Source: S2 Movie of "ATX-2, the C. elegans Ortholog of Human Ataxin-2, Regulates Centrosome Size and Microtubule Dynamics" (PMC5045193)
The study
The authors deplete or mutate ATX-2 in C. elegans, alone or together with other genes, and use immunostaining and time-lapse confocal microscopy of early embryos to ask what the protein does in early cell division, including at centrosomes and microtubules.

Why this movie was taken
It is part of the description of early division in embryos with reduced ATX-2. Embryos express GFP-MOE, which marks actin; the signal is shown in inverted grey, so darker means more GFP. Left panel: control embryo fed the empty RNAi vector (L4440). Right panel: atx-2(RNAi) embryo. Each frame is a Z-projection of the middle 2–3 µm of the embryo, taken every 30 s. The printed clock is min:s and runs from -05:30 to +12:30, with 0 at the first indication of cleavage furrow formation. Arrows mark the initial position of the cleavage furrow. Scale bar 5 µm.

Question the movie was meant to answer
How do cortical actin and the cleavage furrow behave over time in an atx-2(RNAi) embryo compared with a control embryo?

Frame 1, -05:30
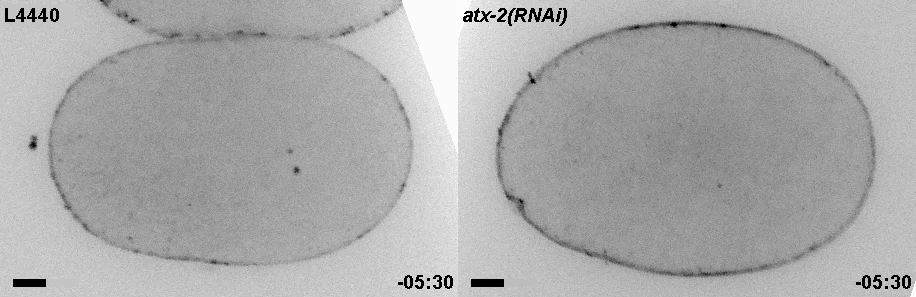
Each embryo is a one-cell C. elegans zygote, whose cortex is a thin layer of actin filaments and myosin II beneath the plasma membrane. GFP-MOE carries moesin's actin-binding domain, so its signal reports filamentous actin. In other work on this zygote, cortical flow concentrates actomyosin anteriorly during polarization. At anaphase the spindle then activates RHO-1 through ECT-2 at the equator, where the formin CYK-1 assembles actin and NMY-2 myosin constricts the ring, giving a larger AB and a smaller P1 cell. The comparison asks whether embryos depleted of ATX-2, an RNA-binding protein that could act indirectly through the products of its target mRNAs, can still place, ingress and complete this furrow.

Both zygotes are undivided now, with no equatorial furrow or actin band. The control is probably past pronuclear meeting: its pseudocleavage furrow is absent, and its cortex is thin and punctate with foci along the anterior half, the pattern known to replace the fibrous meshwork once pronuclei meet (PMC2323969). A dense body just outside its anterior end is probably a polar body. Its cytoplasmic puncta resemble the motile actin comets described with this marker. The atx-2(RNAi) cortex looks more continuous, and two small actin-rich infoldings dent it near one pole; these are probably cortical ruffles or remnants of earlier contractility, not a cleavage furrow. No polar body is seen outside it, though a thin slab could miss one. One embryo per condition cannot establish that these differences come from ATX-2 loss.

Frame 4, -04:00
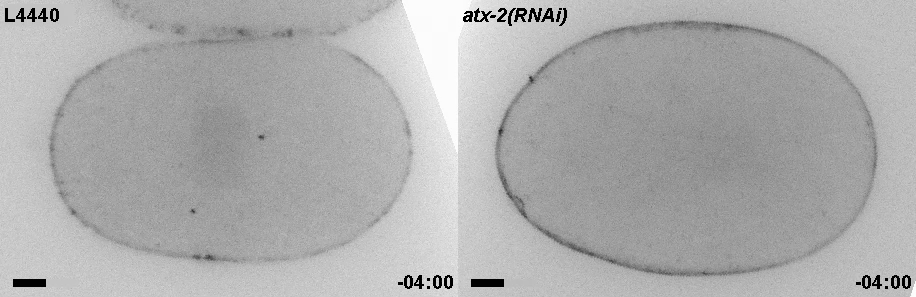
The control zygote is probably moving from pronuclear centration into early mitosis. A diffuse GFP-MOE haze appears near the middle of the cell by -04:30 and is stronger at -04:00. It has no filaments or sharp edge, so it is more likely soluble reporter filling a yolk-poor nuclear or spindle region, perhaps as the nuclear envelope becomes permeable, than new actin assembly. The marker may therefore show the nuclear region indirectly. The atx-2(RNAi) zygote has a broader haze, strongest just posterior of the middle and shifting slightly further posterior by -04:00, so its mitotic stage cannot be read.

The atx-2(RNAi) cortex is relaxing its ruffles: the upper infolding shrinks to a spot and the lower one flattens to a small loop, as expected for leftover contractility rather than furrowing. Control cortical foci weaken abruptly at -04:00, but the polar body vanishes and the neighbouring embryo fades in the same step, so a focus shift probably explains much of this. Neither equator has recruited an actin band, consistent with a cortex still waiting for the anaphase signal.

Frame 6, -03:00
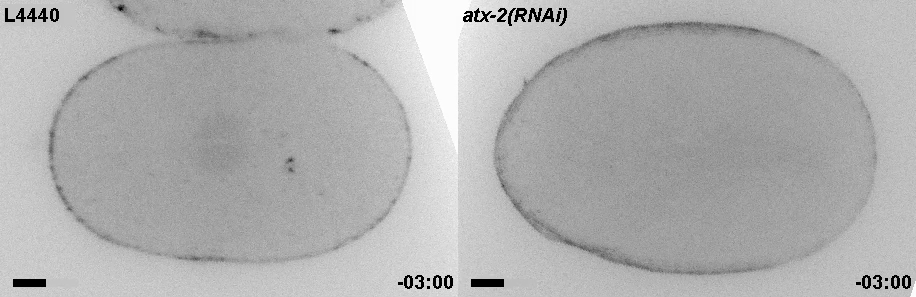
The control zygote is probably assembling its spindle. Its GFP-MOE haze has drawn into a compact, rounder patch near the cell centre, strongest at -03:30, as expected if soluble reporter fills a yolk-poor spindle region, though the marker shows neither microtubules nor chromosomes. Its anterior cortex again carries a row of actin foci, weaker than before -04:00 while the polar body stays out of the slab, so a changed focal plane rather than a lasting loss of cortical actin is the likelier reading. Small actin bodies near the centre appear, scatter and end as a pair, which fits mobile or short-lived structures such as actin comets crossing the imaged slab.

The atx-2(RNAi) zygote has nearly lost its anterior infoldings, completing the relaxation of its ruffles. Its anterior flanks now look broad and streaky while the posterior rim fades, but this came in one step, so a focal shift grazing the cortex is likelier than actin redistribution. Its central haze stays diffuse but reaches well into the posterior half at -03:30 before drawing back; this could be a posteriorly placed nuclear or spindle region, as posterior spindles are known in atx-2 mutants (PMC12426773), though nothing here identifies it. Neither zygote has built an equatorial actin band, consistent with furrow signalling not yet having begun.

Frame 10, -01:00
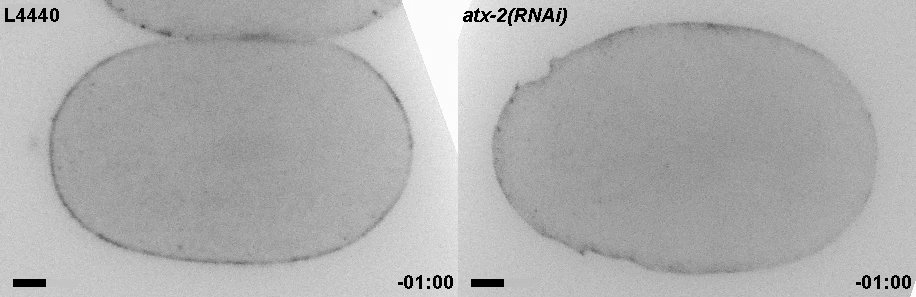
The control zygote is probably completing spindle assembly and approaching anaphase. The diffuse GFP-MOE patch drifts toward the presumed posterior and fades, as expected if the spindle region shifts posteriorly and mixes with cytoplasm, though neither spindle nor chromosomes are visible. Its paired actin bodies are gone by -02:30. Cortical actin becomes a smoother rim by -01:00, with fewer distinct anterior foci and a smooth outline.

The atx-2(RNAi) zygote instead renews cortical contractility: both anterior flanks flatten by about -02:30, then develop jagged notches that deepen, especially on the upper side, through -01:00. This corrects my reading that its ruffles had finished relaxing; the earlier streaks on the flanks may have been cortex beginning to buckle. Actomyosin tension probably pulls the surface inward there, although weakened cortical attachment or stiffness could also permit buckling. The notches sit well anterior of the equator, with no actin band between them, so they resemble ruffles more than a furrow.

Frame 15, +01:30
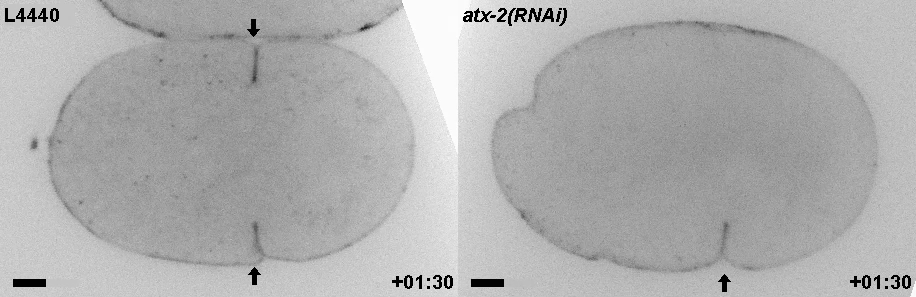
Both zygotes have entered cytokinesis, probably driven by equatorial RHO-1 activation as anaphase spindles elongate, although the marker cannot show the spindle. In the control, the cortex first dents on one side at 00:00. The opposite side follows by +00:30, and by +01:30 both carry actin-rich folds about 6 µm deep, slightly posterior of the middle. Its posterior rim meanwhile thins, compatible with polar actin clearing or a focus shift. Cytoplasmic actin puncta multiply from 00:00, first in the anterior half and by +01:30 in the posterior too, with no comparable rise in the atx-2(RNAi) zygote.

The atx-2(RNAi) zygote also assembles furrow actin, denting slightly by -00:30 and ingressing about 7–8 µm by +01:30, but only from one side. Its opposite cortex does respond: from +00:30 to +01:30 an actin band gathers there, several micrometres posterior of the furrow's level, with only slight wrinkling. Control ingression also begins unevenly, as is known for this zygote (PMC12013513), so this may be exaggerated asymmetry; a division plane tilted by a misoriented spindle, a ring tilted relative to the slab, or weak contraction on that side are alternatives.

Its upper anterior notches merge into one deeper indentation, while the lower ones flatten. The upper notch is thus more persistent than ordinary ruffling, but lacks the furrow's dense actin, suggesting ectopic or unresolved cortical contractility.

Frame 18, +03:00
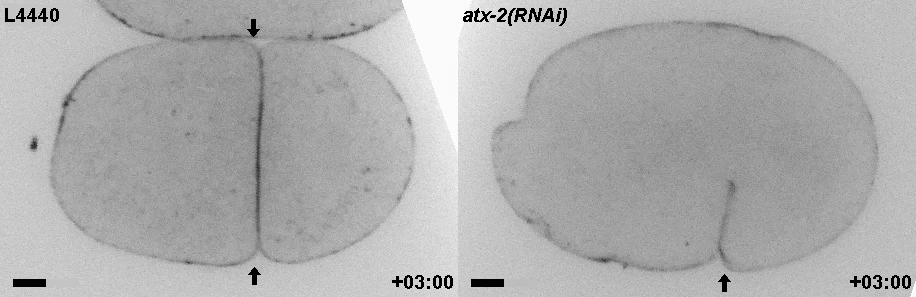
The control zygote drives its contractile ring nearly shut: its two folds deepen, actin concentrated near their tips, until about 5–6 µm separates them at +02:30, and one continuous actin-rich partition spans the cell at +03:00. It separates a larger presumptive AB from a smaller P1, although the marker cannot show whether abscission is complete. AB also regains cortical actin on its anterior flank, probably renewed contractility.

The atx-2(RNAi) furrow keeps ingressing from one side, to roughly 13 µm, and gains slightly less per step at the end, about 2 µm per 30 s falling below that, while the control closes faster. The opposite cortex carries an actin band that peaks around +02:00 at about twice its pre-furrow level, yet makes only a shallow inflection, about 5–6 µm posterior of the furrow's level. Because control asymmetry has resolved while this persists, ordinary uneven ingression is less likely. The furrow signal seems to reach that side without productive contraction. The offset also fits an oblique division plane, as from a misplaced spindle (atx-2 mutants often have transverse posterior ones, PMC12426773), but no spindle is marked here.

Its upper anterior notch persists and the lower flank ruffles again, so ectopic contractility continues alongside the furrow.

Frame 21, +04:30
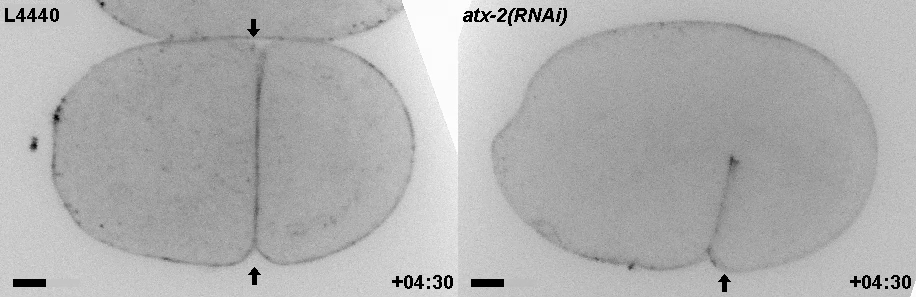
The control embryo has moved from constriction to remodelling its new boundary. The AB–P1 partition stays closed but loses much of its GFP-MOE signal, as expected when ring actin disassembles and a thinner cortex remains, though bleaching or focus may contribute. AB's anterior cortex flattens from about +04:00 and gathers dense actin foci, probably local cortical contraction.

The atx-2(RNAi) furrow is still constricting, but slowly: its tip advances about 1.2 µm per 30 s, clearly less than its earlier average, and has not reached the middle of the cell's width. Actin thins along the furrow's walls but builds into a wedge at the tip, so the leading edge probably still holds contractile material. The opposite equator keeps only its shallow inflection, leaving the one-sided ingression unresolved.

The deep upper anterior notch relaxes into a broad hollow and the lower ruffles shrink, so this ectopic contractility is reversible, contrary to the persistence I stressed earlier. Relaxing tension there has not visibly sped the furrow.

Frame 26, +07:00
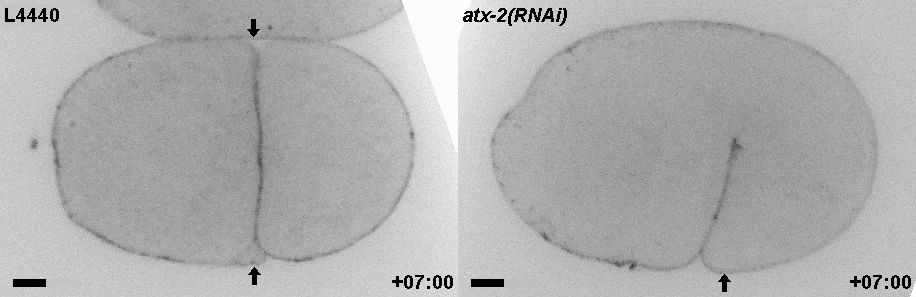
The control embryo is now reshaping an established cell–cell contact. The AB–P1 boundary brightens briefly at +06:30 but never regains the density it had on closing at +03:00, so ring actin has largely gone and a thinner, fluctuating cortex remains. By +07:00 the boundary bends toward P1, probably because cortical tension or internal pressure differs between the cells. AB's anterior foci come and go while its surface becomes faceted, consistent with short-lived actomyosin contractions.

The atx-2(RNAi) furrow nearly stalls: its tip gains about 1.5 µm and crosses mid-width by +05:30, then adds well under 1 µm by +07:00. The actin-rich tip persists but narrows, suggesting declining contractile material or force; resistance or lost spindle-derived signals could also contribute. The opposite cortex loses its actin band, back to pre-furrow level by about +06:30, and its inflection flattens instead of furrowing, which favours a contractile signal that failed there, though a tilted division plane remains possible. Because the furrow does not retract, its walls are probably still being held in place. Its mouth meanwhile drifts anteriorly, about 4 µm from its starting site by +07:00, so the furrow tilts while its tip barely moves. Renewed actin patches on the lower anterior flank show that the cortex can still assemble actin elsewhere.

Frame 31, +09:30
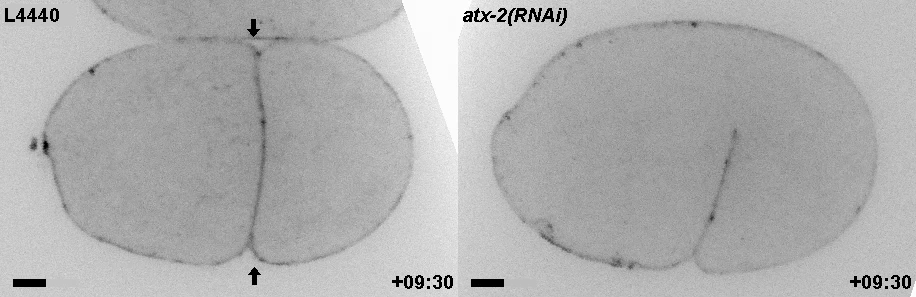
The control embryo keeps a stable, closed AB–P1 contact while AB changes shape. The boundary remains bowed toward P1, and AB rounds out anteriorly by +08:00, which could reflect relaxed cortical contraction or early mitotic rounding. From +08:30 a dense GFP-MOE focus persists at AB's anterior tip, facing the outlying polar body. It may be the second polar body, which normally stays on the embryo's surface and is later engulfed, usually by AB-lineage cells (PMC11581207), or actin that AB assembles locally.

The atx-2(RNAi) furrow creeps about 1–2 µm farther, mostly in the first minute, and ends about 3 µm past mid-width. Its actin wedge disappears, leaving thin walls with scattered foci and supporting failing contractile drive at the tip. The walls do not reopen, so the membrane is still held, perhaps by adhesion, but the opposite equator is smooth again and division incomplete.

A dense round body near the furrow at +08:30 looks hollow at +09:00 and is gone by +09:30, possibly an actin-coated vesicle. Small folds and a rounded, actin-outlined loop are again clear on the lower anterior flank, so ectopic contractility persists.

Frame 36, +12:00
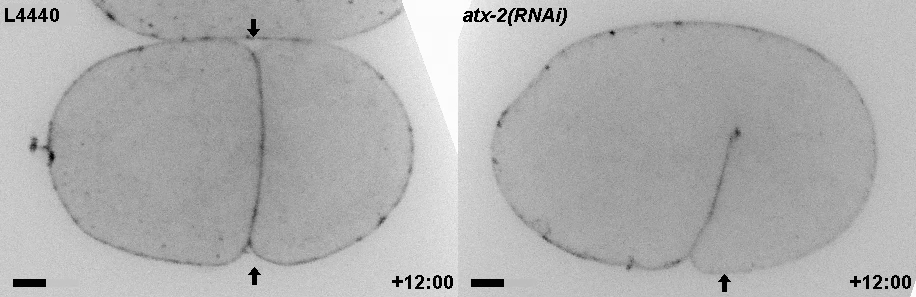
The control embryo keeps its AB–P1 contact closed and bowed toward P1 while AB smooths its last flattened anterior flank, consistent with mitotic rounding, although no new furrow appears. The actin focus at AB's anterior tip stretches along the cortex, intensifies around +11:00 to +11:30, then shrinks beside a thin link reaching toward the outlying polar body. Such remodelling shows active cortical actin, but it does not exclude a second polar body lying there: AB's cortex may be engaging one.

The atx-2(RNAi) furrow has stopped: its tip stays within about 0.5 µm, roughly 3 µm past mid-width, neither advancing nor retracting appreciably. Actin nevertheless gathers at the tip from about +11:00 into a dense spot by +11:30, so the loss I described at +09:30 was not permanent. This could be renewed contractility or a remnant condensing, but it produces no ingression. The furrow mouth, too, has nearly stopped drifting, about 5–6 µm anterior of the marked starting site, where it was perhaps pulled by tension in the more actin-rich anterior cortex. The opposite equator remains smooth, leaving the two halves joined.

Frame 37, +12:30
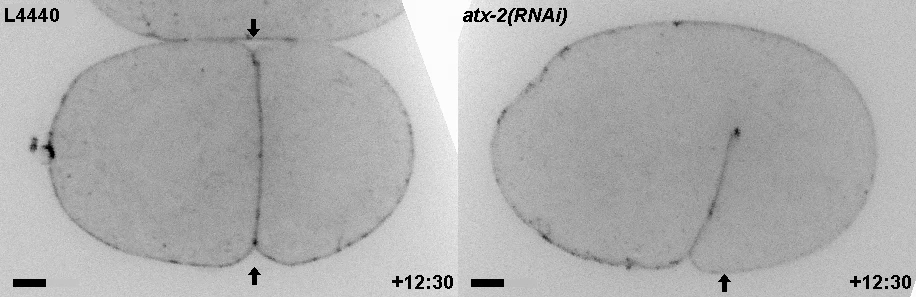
The control embryo ends with two fully partitioned cells whose contact is still adjusting. The AB–P1 boundary looks slightly straighter, and compact actin foci sit at both edges where it meets the surface. The cells' tension or pressure difference may be evening out, though one 30 s step cannot show a trend. The actin focus at AB's anterior tip becomes dense again facing the outlying polar body, so the shrinkage at +12:00 was a fluctuation; it could be a dynamic cortical patch, AB's cortex engaging a second polar body, or both.

The atx-2(RNAi) furrow stays arrested past mid-width. Its tip keeps a dense actin spot without advancing, so actin accumulation alone is not producing effective constriction; the marker cannot show whether active myosin is present. The upper anterior flank becomes more scalloped with small foci, so cortical contractility persists elsewhere. In this embryo, the furrow starts and ingresses from one side but does not complete division within the recording; retraction might still follow.

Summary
The one-cell zygote divides when anaphase spindle signals activate RHO-1 at the equator, where formin-built actin and myosin II form a constricting ring; this pathway is known from other work. GFP-MOE shows only the actin. Before -00:30 neither zygote has an equatorial actin band, but the atx-2(RNAi) anterior cortex ruffles, relaxes by about -03:00 and buckles again by -01:00. The atx-2(RNAi) furrow dents at -00:30 and the control at 00:00. The control ingresses first from one side, then from both by +00:30, and closes a partition by +03:00. This AB–P1 contact then loses nearly half its actin signal, fluctuates and bows toward P1 by +07:00, while AB's cortex forms short-lived foci and later rounds. The atx-2(RNAi) zygote ingresses from one side only, to roughly 13 µm by +03:00, slows by +04:30 and nearly stalls by +07:00. Its opposite cortex gathers an actin band that peaks around +02:00, makes only a shallow inflection, and fades by about +06:30. The tip stops about 3 µm past mid-width by about +09:30 and holds there to +12:30 without appreciable retraction, leaving the halves joined.

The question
In the control, furrow actin deepens from both sides and forms a complete partition by +03:00, which stays closed to +12:30. In the atx-2(RNAi) embryo the furrow starts on time and gathers actin, but advances from one side, slows (+03:00 to +07:00) and remains incomplete at +09:30 and +12:30. Its anterior cortex ruffles before furrowing (-05:30, -01:00) and during it (+03:00). The movie therefore answers clearly for these two embryos, but only partly for ATX-2 in general: there is one embryo per condition, a thin central slab may hide a tilted ring, and neither the cause nor the final fate of the furrow is shown. Failed cytokinesis is also reported in atx-2(b261) mutants (PMC12426773).

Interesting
First, the atx-2(RNAi) furrow arrests without retracting, and a dense actin spot gathers at its tip from about +11:00. Actin may persist without productive myosin, or adhering walls may hold the membrane. I am confident of the arrest, not its cause. Full-volume imaging of NMY-2, RHO-1 activity and a membrane marker, continued into the next cycle, would test this and ring tilt.

Second, the atx-2(RNAi) anterior cortex buckles from -01:00, before the furrow, and its notches later relax. Contractility may be excessive, cortical attachment weak, or the eggshell abnormal, since eggshell defects are known in atx-2 mutants (PMC12426773); moderately sure of ectopic contractility, since ruffling also occurs normally earlier in polarization. Cortical laser cuts, eggshell-permeability tests and partial nmy-2 depletion across many staged embryos would separate these.

Third, the division plane is oblique: the opposite actin band lies several micrometres posterior of the furrow, and the furrow mouth shifts about 5 µm anteriorly, mostly between +02:00 and +09:30, while its tip stays put. A misplaced spindle, often transverse and posterior in atx-2 mutants (PMC12426773), could set a lopsided plane; unequal cortical tension could pull the mouth. I am sure of the shift, not of the spindle. Imaging a spindle marker together with actin and cortical flow would separate them.

